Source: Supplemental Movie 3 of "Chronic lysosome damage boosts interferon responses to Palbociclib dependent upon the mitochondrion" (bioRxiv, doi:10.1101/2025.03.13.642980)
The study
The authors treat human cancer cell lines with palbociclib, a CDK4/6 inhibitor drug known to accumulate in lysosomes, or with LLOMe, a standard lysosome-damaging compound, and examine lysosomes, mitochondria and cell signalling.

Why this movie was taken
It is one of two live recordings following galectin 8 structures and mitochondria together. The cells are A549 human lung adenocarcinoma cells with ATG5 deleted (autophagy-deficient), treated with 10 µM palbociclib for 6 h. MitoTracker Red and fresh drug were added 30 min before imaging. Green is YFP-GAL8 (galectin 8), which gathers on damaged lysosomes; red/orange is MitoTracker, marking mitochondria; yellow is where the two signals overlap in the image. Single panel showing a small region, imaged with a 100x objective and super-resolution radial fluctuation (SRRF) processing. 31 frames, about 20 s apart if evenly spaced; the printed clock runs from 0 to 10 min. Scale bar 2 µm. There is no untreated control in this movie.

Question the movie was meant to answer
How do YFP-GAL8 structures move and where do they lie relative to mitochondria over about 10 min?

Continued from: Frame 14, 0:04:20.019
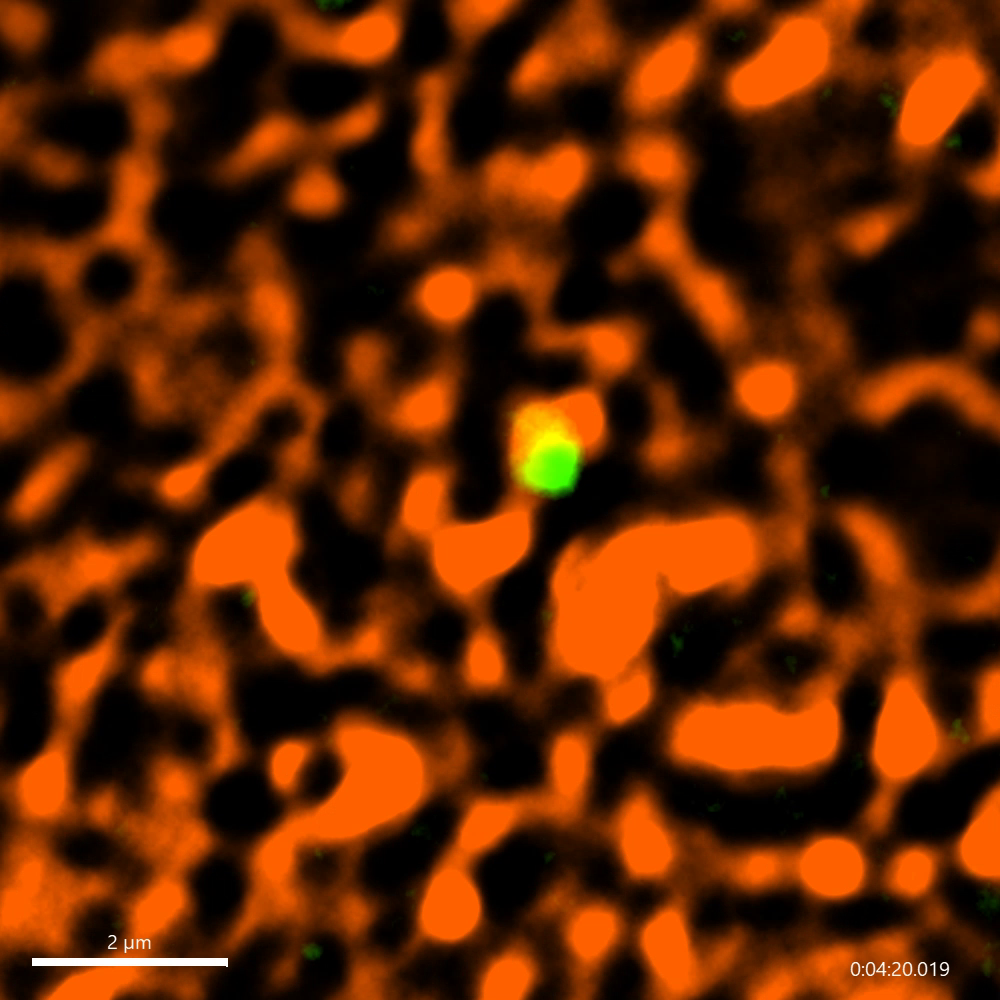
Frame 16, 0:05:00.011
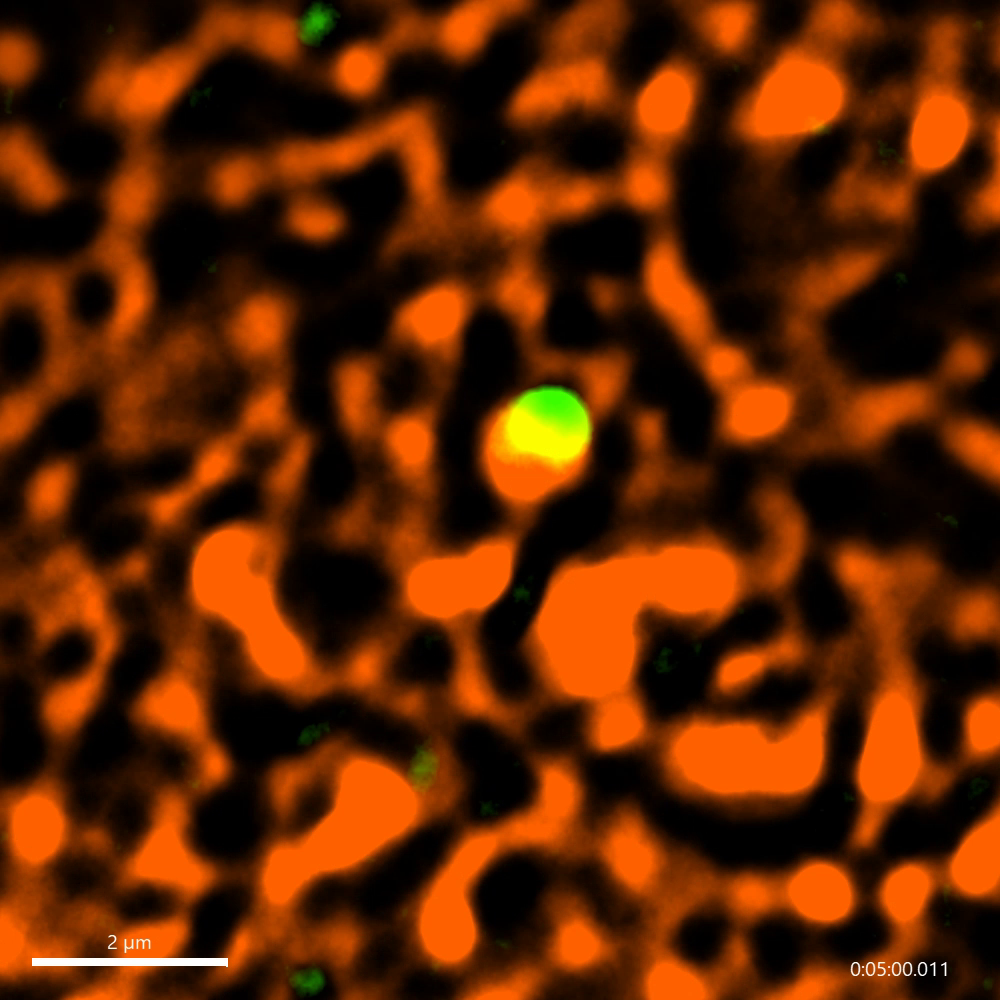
The galectin 8-coated lysosome and its mitochondrial neighbour swap sides without separating. The lysosome stays below a rounded mitochondrial body for the first 20 s. It then shifts about 0.4 µm against the shared drift while the body moves roughly with it, ending up on the body's opposite side. This fits the lysosome sliding over the mitochondrion, or the two tumbling as a tethered pair; motor pulling could drive either. YFP-GAL8 dims midway and then recovers fully, so it probably left focus briefly rather than losing its galectin 8 coat.

Fainter YFP-GAL8 patches now persist across successive frames. One brightens while drifting into the field, another moves with its surroundings beside a broad mitochondrion, and a third, moving with the drift near the edge of the field, brightens by 5:00. They may mark additional, less heavily coated lysosomes, but remain tentative.

The rounded mitochondrion stays linked to the large hooked one by a dim neck, so neither fusion nor separation is shown.

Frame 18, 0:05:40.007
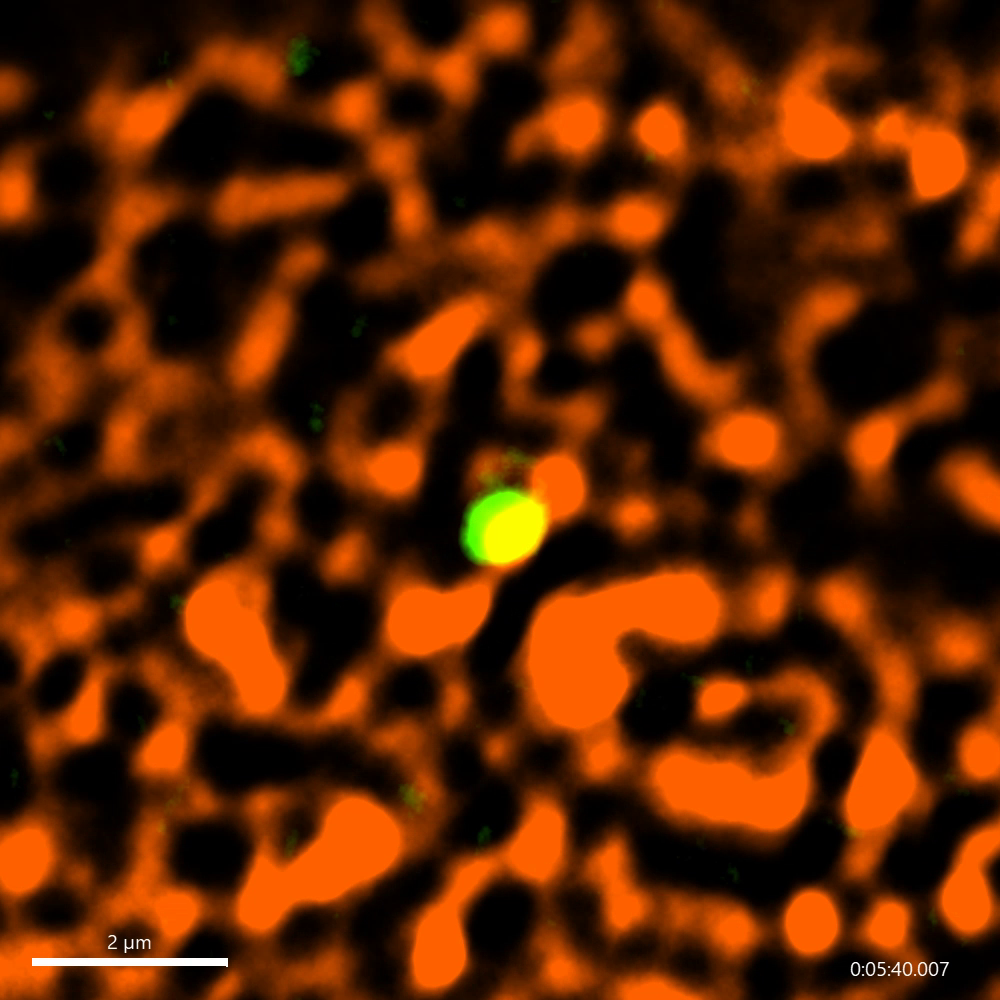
The galectin 8-coated lysosome reverses again and, for 40 s, moves faster than its surroundings in much the same direction as the shared drift. It gains about 0.4-0.5 µm on neighbouring mitochondria in each 20 s step, roughly 0.8 µm in all. This is the most sustained relative movement so far, and fits motor pulling or release of a stretched tether better than passive flow.

It crosses the mitochondrial body it had sat above. At 5:20 MitoTracker shows below it and on one flank; by 5:40 the lysosome has moved past the flank body and nears a rod-shaped mitochondrion. The MitoTracker lying within the YFP-GAL8 outline still joins that flank body through a narrower waist, as one dumbbell-shaped mitochondrion passing under or over the lysosome would. This favours apposition over luminal dye, and the moving lysosome may be drawing part of its neighbour along.

A faint YFP-GAL8 and MitoTracker trace lies near the lysosome's previous position: possibly shed membrane, more simply motion during SRRF acquisition. Two faint YFP-GAL8 patches persist and simply drift.

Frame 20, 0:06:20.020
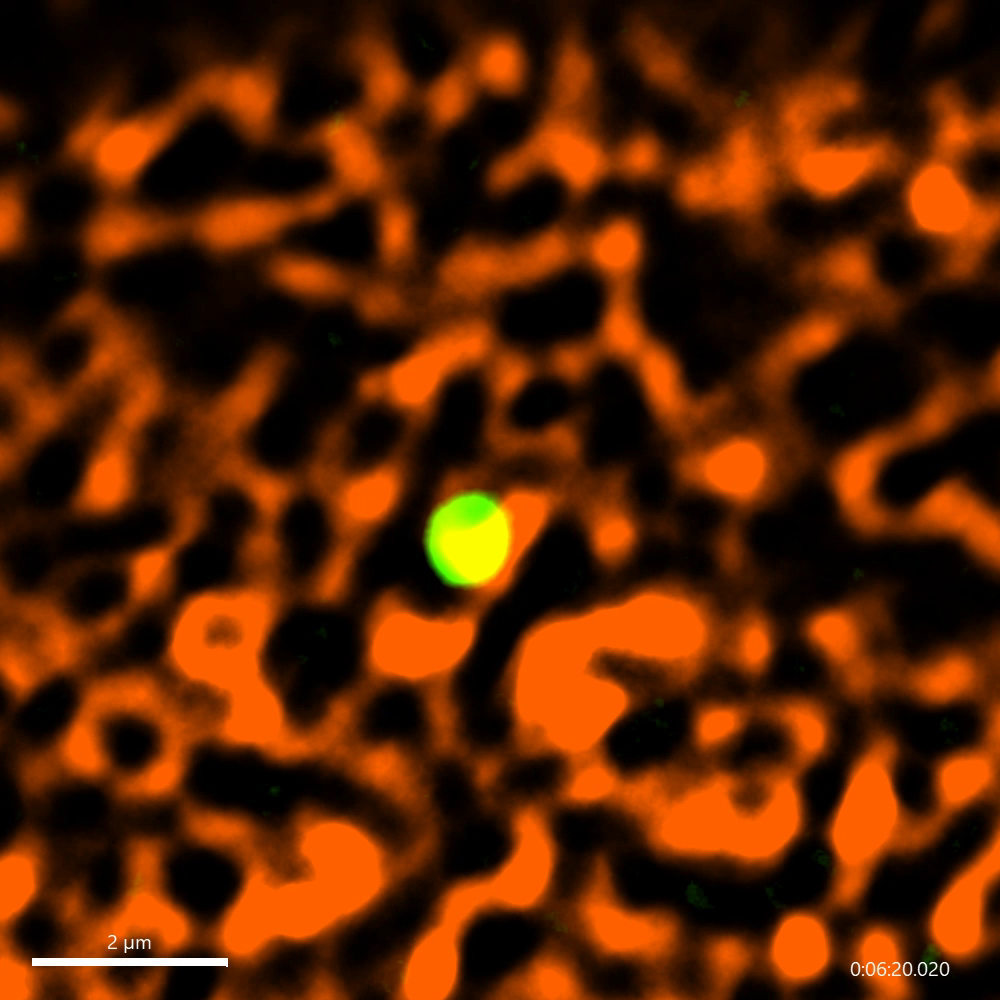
The galectin 8-coated lysosome does not continue its run. For 20 s it nearly stalls while neighbouring mitochondria drift past, then it shifts about 0.35 µm, only some 0.2 µm of it independent of them and mostly sideways. This stop-start behaviour fits intermittent motor pulling or a loose tether better than sustained transport. Its dense YFP-GAL8 shows the damage mark persists.

MitoTracker spreads from one side to most of the lysosome, and a mitochondrial wedge runs along its flank, continuous with the overlap. This again favours close apposition, though luminal dye is not excluded. The faint YFP-GAL8 trace left behind has gone, weakening the shed-membrane idea, and the two drifting patches fade too.

The arched mitochondrion opens a round central gap that widens over both steps, although its centre dims only by about half, and others become notched. They may be curling or becoming indented, or be pressed by unlabelled vesicles, but several changing together could also mean altered focus or SRRF scaling.

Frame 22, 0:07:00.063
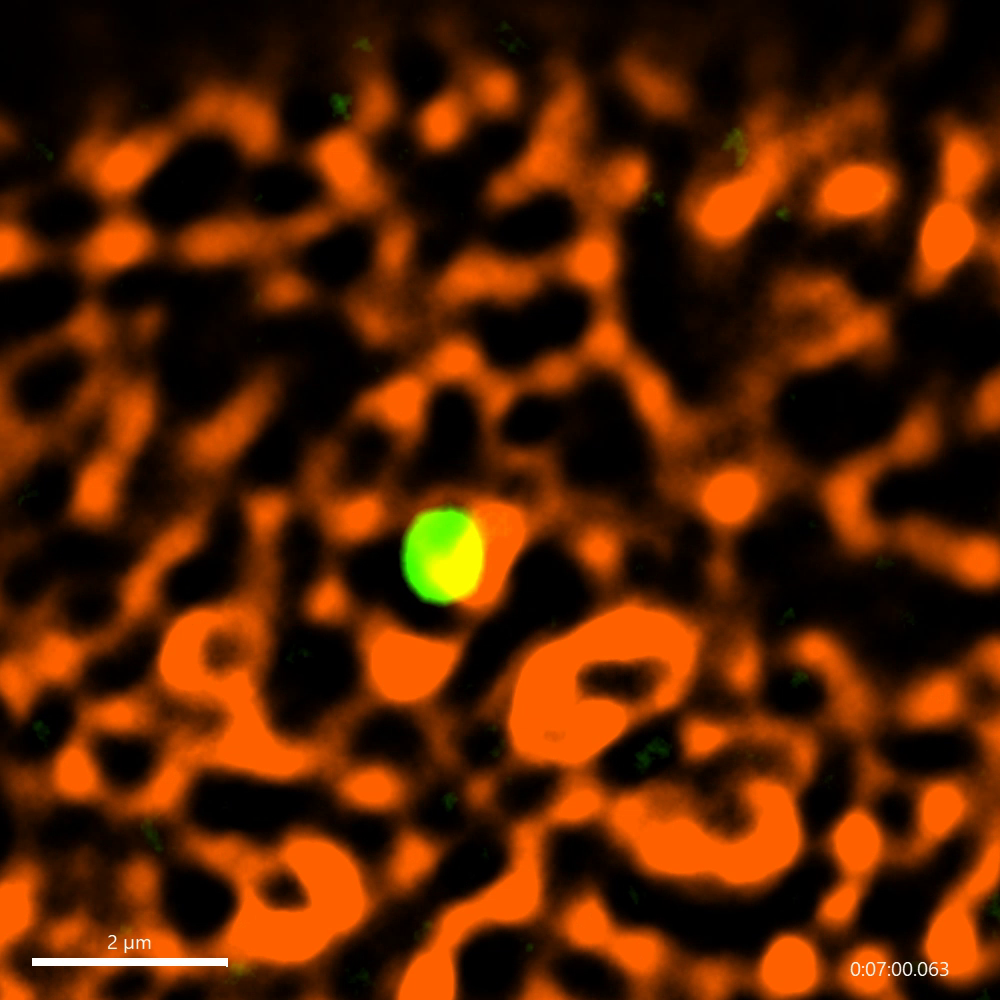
Several mitochondria take on ring or cup shapes. The large hooked mitochondrion bends its free tip toward its lower arm, narrowing the opening by 6:40 and enclosing a dark gap by 7:00, though overlap could mimic a joined tip. A lower neighbour's notch becomes a closed hole, a formerly straight rod beyond the hook deepens into a cup, and the arched mitochondrion's ring fades along one side. Such different changes are hard to explain by one shared scaling effect, but MitoTracker is slowly weakening in the thickest bodies, which could unmask hollows. In uncoupled cells, ring-like mitochondria proved mostly to be indented spheroids rather than true rings (PMC5762872), and without a control palbociclib cannot be blamed.

The galectin 8-coated lysosome shifts about 0.3 µm, mostly with its surroundings and only about 0.15 µm relative to them, so its stop-start movement is in a quiet phase. MitoTracker overlap retreats to the side facing the flanking mitochondrion as that body becomes broader outside the lysosome. This favours a mitochondrion emerging from over or under it rather than fixed luminal dye. Dense YFP-GAL8 persists, while a faint patch beside the hooked mitochondrion brightens but remains tentative.

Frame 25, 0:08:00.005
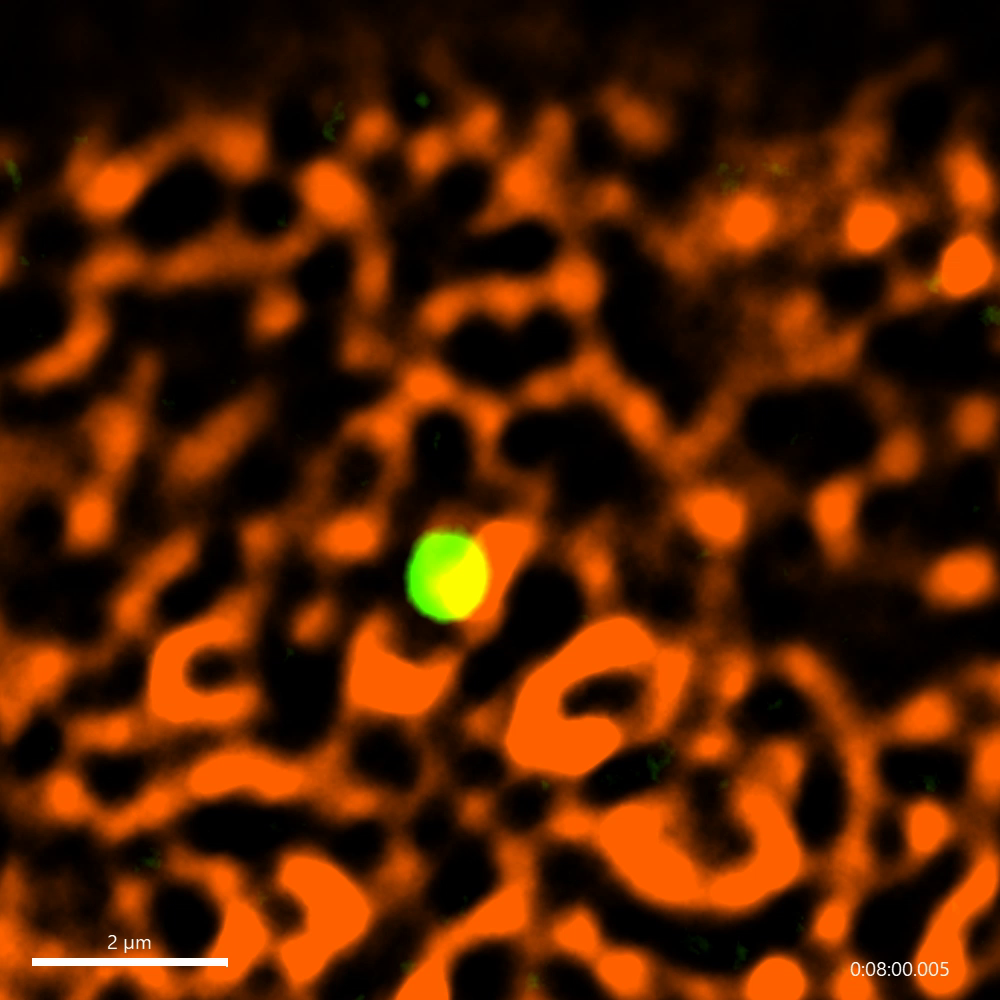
Some curled mitochondria are now opening or separating while others stay curled. The lower ring gaps by 7:40 and by 8:00 looks like a C-shaped arm beside a separate lower piece. The cup-shaped mitochondrion on the left loses the tail linking it to the rod below; the gap widens through 8:00, making fission more plausible than earlier brief breaks, though focus loss remains possible. The cupped rod beyond the hook parts along a seam at 7:20 but is joined again by 8:00, a reminder that brief breaks prove little. The large hook still encloses its gap, but its far arm is dimmer at 8:00, so a continuous ring is unproven.

The galectin 8-coated lysosome stays in a quiet phase, shifting about 0.1-0.15 µm relative to its neighbours. MitoTracker overlap spreads, then retreats to the same flank, still continuous with the mitochondrion there, as expected for a lasting neighbour. At 7:20 a faint YFP-GAL8 trace overlies that mitochondrion, then disappears by 8:00; lysosome wobble during acquisition is likelier than shed membrane. Its coat persists. The mitochondrion below becomes cupped toward the lysosome, without visible contact.

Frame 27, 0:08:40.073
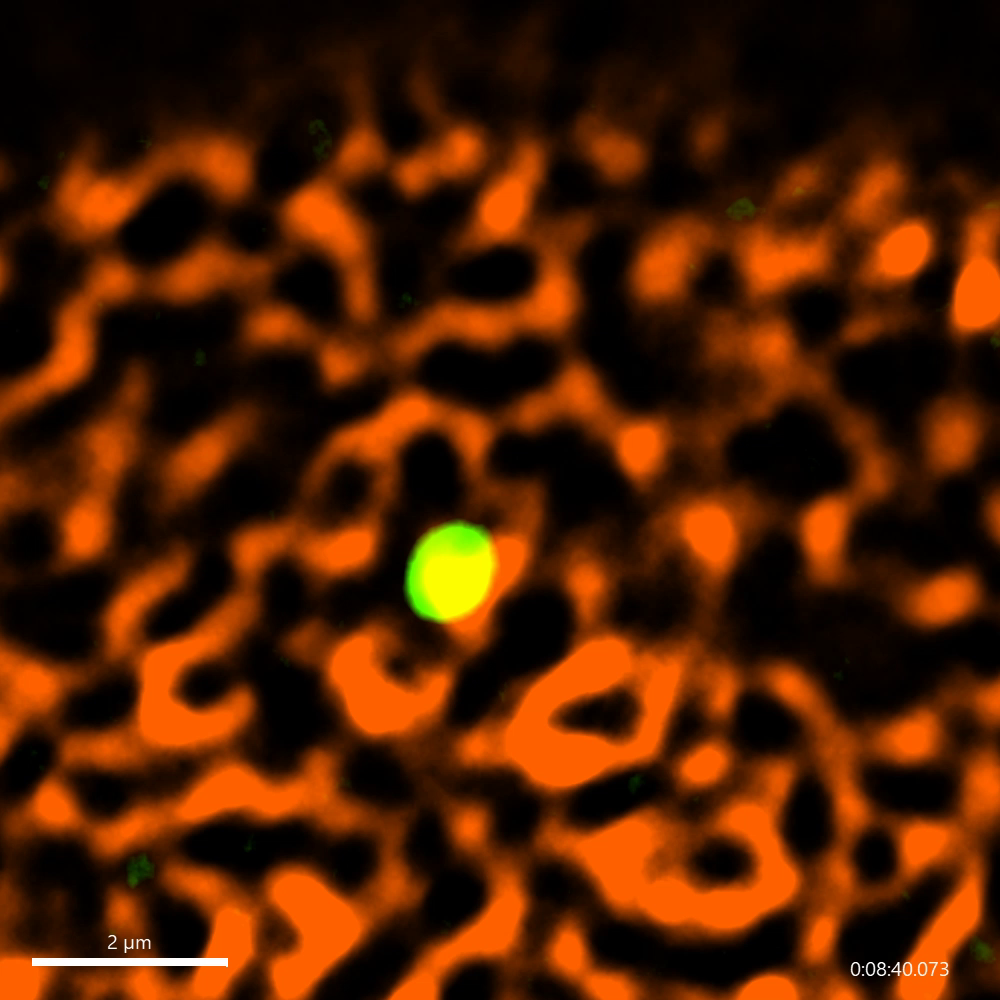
The galectin 8-coated lysosome slides over its mitochondrial neighbour. It holds its place in the field while surrounding mitochondria shift about 0.2 µm, so it moves roughly 0.25 µm relative to them. The exposed end of the flanking mitochondrion moves mostly with the surroundings, so the two do not travel as one rigid unit. MitoTracker overlap spreads from the flank over most of the lysosome as the mitochondrion's exposed part narrows, and the MitoTracker signal runs unbroken from the overlap into that exposed end. A mitochondrion lying under or over the lysosome, loosely associated with it, fits this best. YFP-GAL8 stays dense, with no sign of clearance.

Mitochondria remain curled, so the opening at 8:00 was not a general reversal. The large hook's far arm brightens, ringing its gap more fully, and the cupped rod beyond it bends inward until dim signal encloses a hole. The cup below the lysosome deepens into a C. Overlap could still mimic the closures. Elsewhere, a V-shaped strand breaks by 8:20 and one arm ends in a rounded body by 8:40, possibly fission or loss of focus. Faint YFP-GAL8 patches remain tentative.

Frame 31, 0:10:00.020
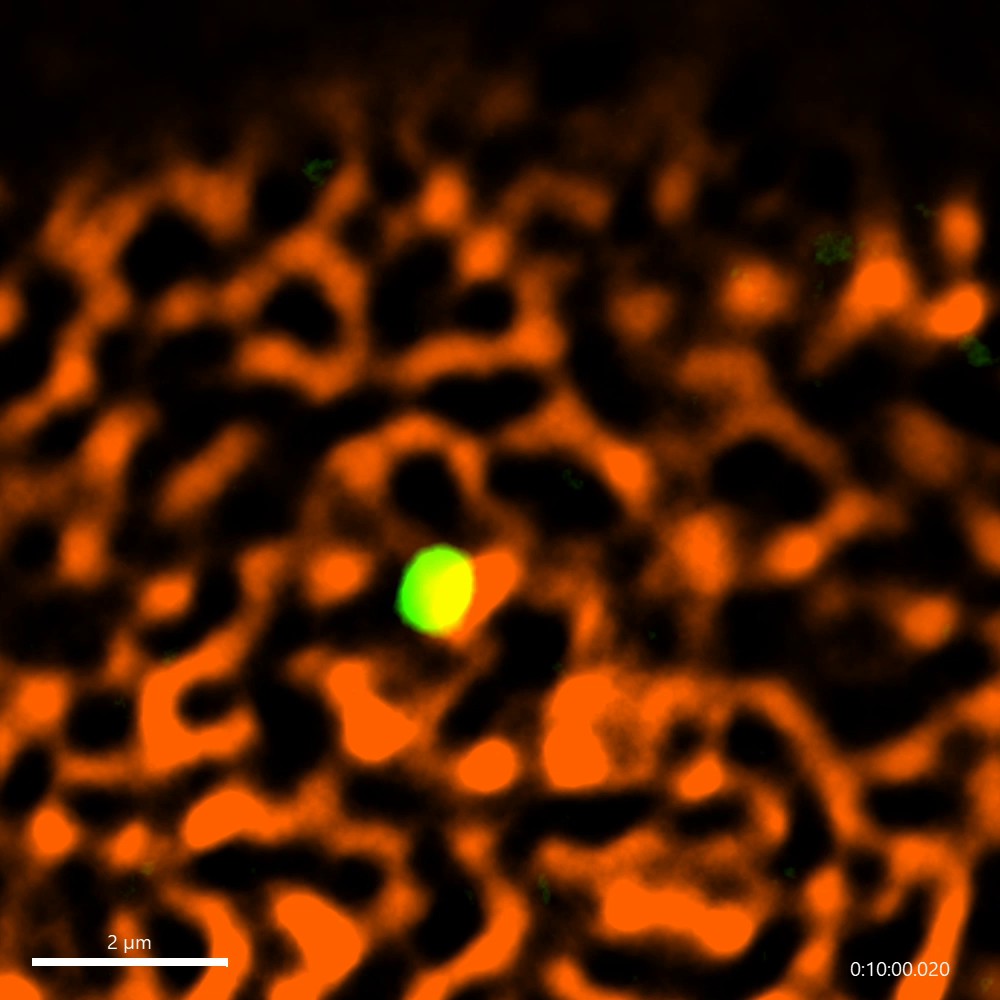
The galectin 8-coated lysosome ends the recording in a quiet phase, still beside its mitochondrial neighbour. It shifts about 0.25 µm, leaving only about 0.1 µm relative to its surroundings. MitoTracker overlap retreats to the flank as the mitochondrion there becomes more exposed, still as one unbroken body, so changing overlap in depth explains it better than fixed luminal dye. The coat persists with no sign of clearance, though its signal is too near saturation to show small losses and ten minutes is too short to show failed repair.

The large hooked mitochondrion gives the strongest fission candidate so far. Its central gap fills with dim signal from 9:00 as a lower bulge extends, the connection narrows, and by 10:00 a rounded body lies across a dark gap. Only that last frame shows the gap clearly, and a separate mitochondrion sliding out from beneath could look similar.

The cupped rod loses its upper rim and becomes a crescent, while the cup below the lysosome loses an arm. These curled forms are therefore transient shapes or focal sections. MitoTracker has also weakened in the thickest bodies, which may exaggerate late gaps. Faint YFP-GAL8 patches come and go, including near what is probably the cell's thin margin, without lasting brightening, and remain tentative.

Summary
Palbociclib can become trapped in lysosomes. When a lysosomal membrane ruptures, cytosolic galectin 8 binds the exposed luminal glycans, and without ATG5 such lysosomes probably persist. One densely coated lysosome, already marked at 0:00, keeps its coat to 10:00, though its saturated signal would hide small losses. It travels about 4.6 µm net, but only about 0.4 µm net relative to surrounding mitochondria. The companion recording, with the same clock, drifts almost identically step by step, so the shared movement is probably sample, stage or whole-cell drift rather than cytoplasmic flow. Superimposed are short independent movements, clearest from 3:40 to 5:40, that reverse or stall, fitting intermittent motor pulling or a loose tether. After 6:20 it is quieter. MitoTracker overlap shifts sides repeatedly, usually continuous with an adjacent mitochondrion, as if the organelles slide past one another. A second galectin 8 structure appears at 2:00, moves independently by 3:00 and is gone at 3:40. Mitochondria are short rods that remodel, forming ring and cup shapes around 7:00, some of which later open or fade; a possible fission gap appears at 10:00.

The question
Partly. The main galectin 8 structure moves mostly with the whole field, adding intermittent shifts of up to about 0.5 µm per 20 s without sustained directed transport; 3:40 to 5:40 show this best. It overlaps or adjoins MitoTracker signal throughout, with clear flanking mitochondria at 2:20, 4:20, 7:00 and 10:00. Mitochondria are so crowded that, from 0:40 on, most circles of its size placed at random would touch one. Its overlap is nevertheless larger than expected by chance: typically about half its area or more, against about a quarter to a third for random circles. This rests on one structure, and an isolated one in the companion recording overlaps less. The second structure changed mitochondrial neighbours between 2:20 and 3:00, so association need not be fixed. The movie cannot show membrane contact, because the single view does not resolve depth; unbroken MitoTracker signal from overlap into neighbour makes purely luminal dye unlikely but does not exclude it. Without a control, it cannot show that damage causes this association.

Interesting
1. The damaged lysosome and a mitochondrion stay paired while changing sides (4:20 to 5:00) and sliding over each other (8:40), so a flexible association fits better than a rigid tether. In human neurons, mitochondria-lysosome contacts last about 90 s on average (PMC7985376), much shorter than this proximity, but contact itself is unproven here. Confidence is moderate for persistent proximity, low for a tether. Volumetric imaging with a split-fluorescence contact reporter, nocodazole treatment and comparison with undamaged lysosomes would test it; an outer-membrane marker would exclude luminal dye.

2. The second galectin 8 structure brightens progressively from 2:00 to 3:20, then vanishes by 3:40. It may be a new rupture, or a coated lysosome crossing the focal plane; the abrupt loss favours focus. Confidence in new damage is low. Rapid z-stacks with LAMP1 and a lysosomal pH or leakage reporter would separate these.

3. Mitochondria form transient ring and cup shapes (7:00), some then separating. This may reflect stress, vesicles pressing on them, focal sections, or hollows unmasked as MitoTracker weakens in the thickest bodies. In uncoupled cells such rings were mostly indented spheroids (PMC5762872). Confidence is moderate for shape change, low for a drug effect. Untreated controls, a matrix-targeted fluorescent protein and DRP1 depletion would help.

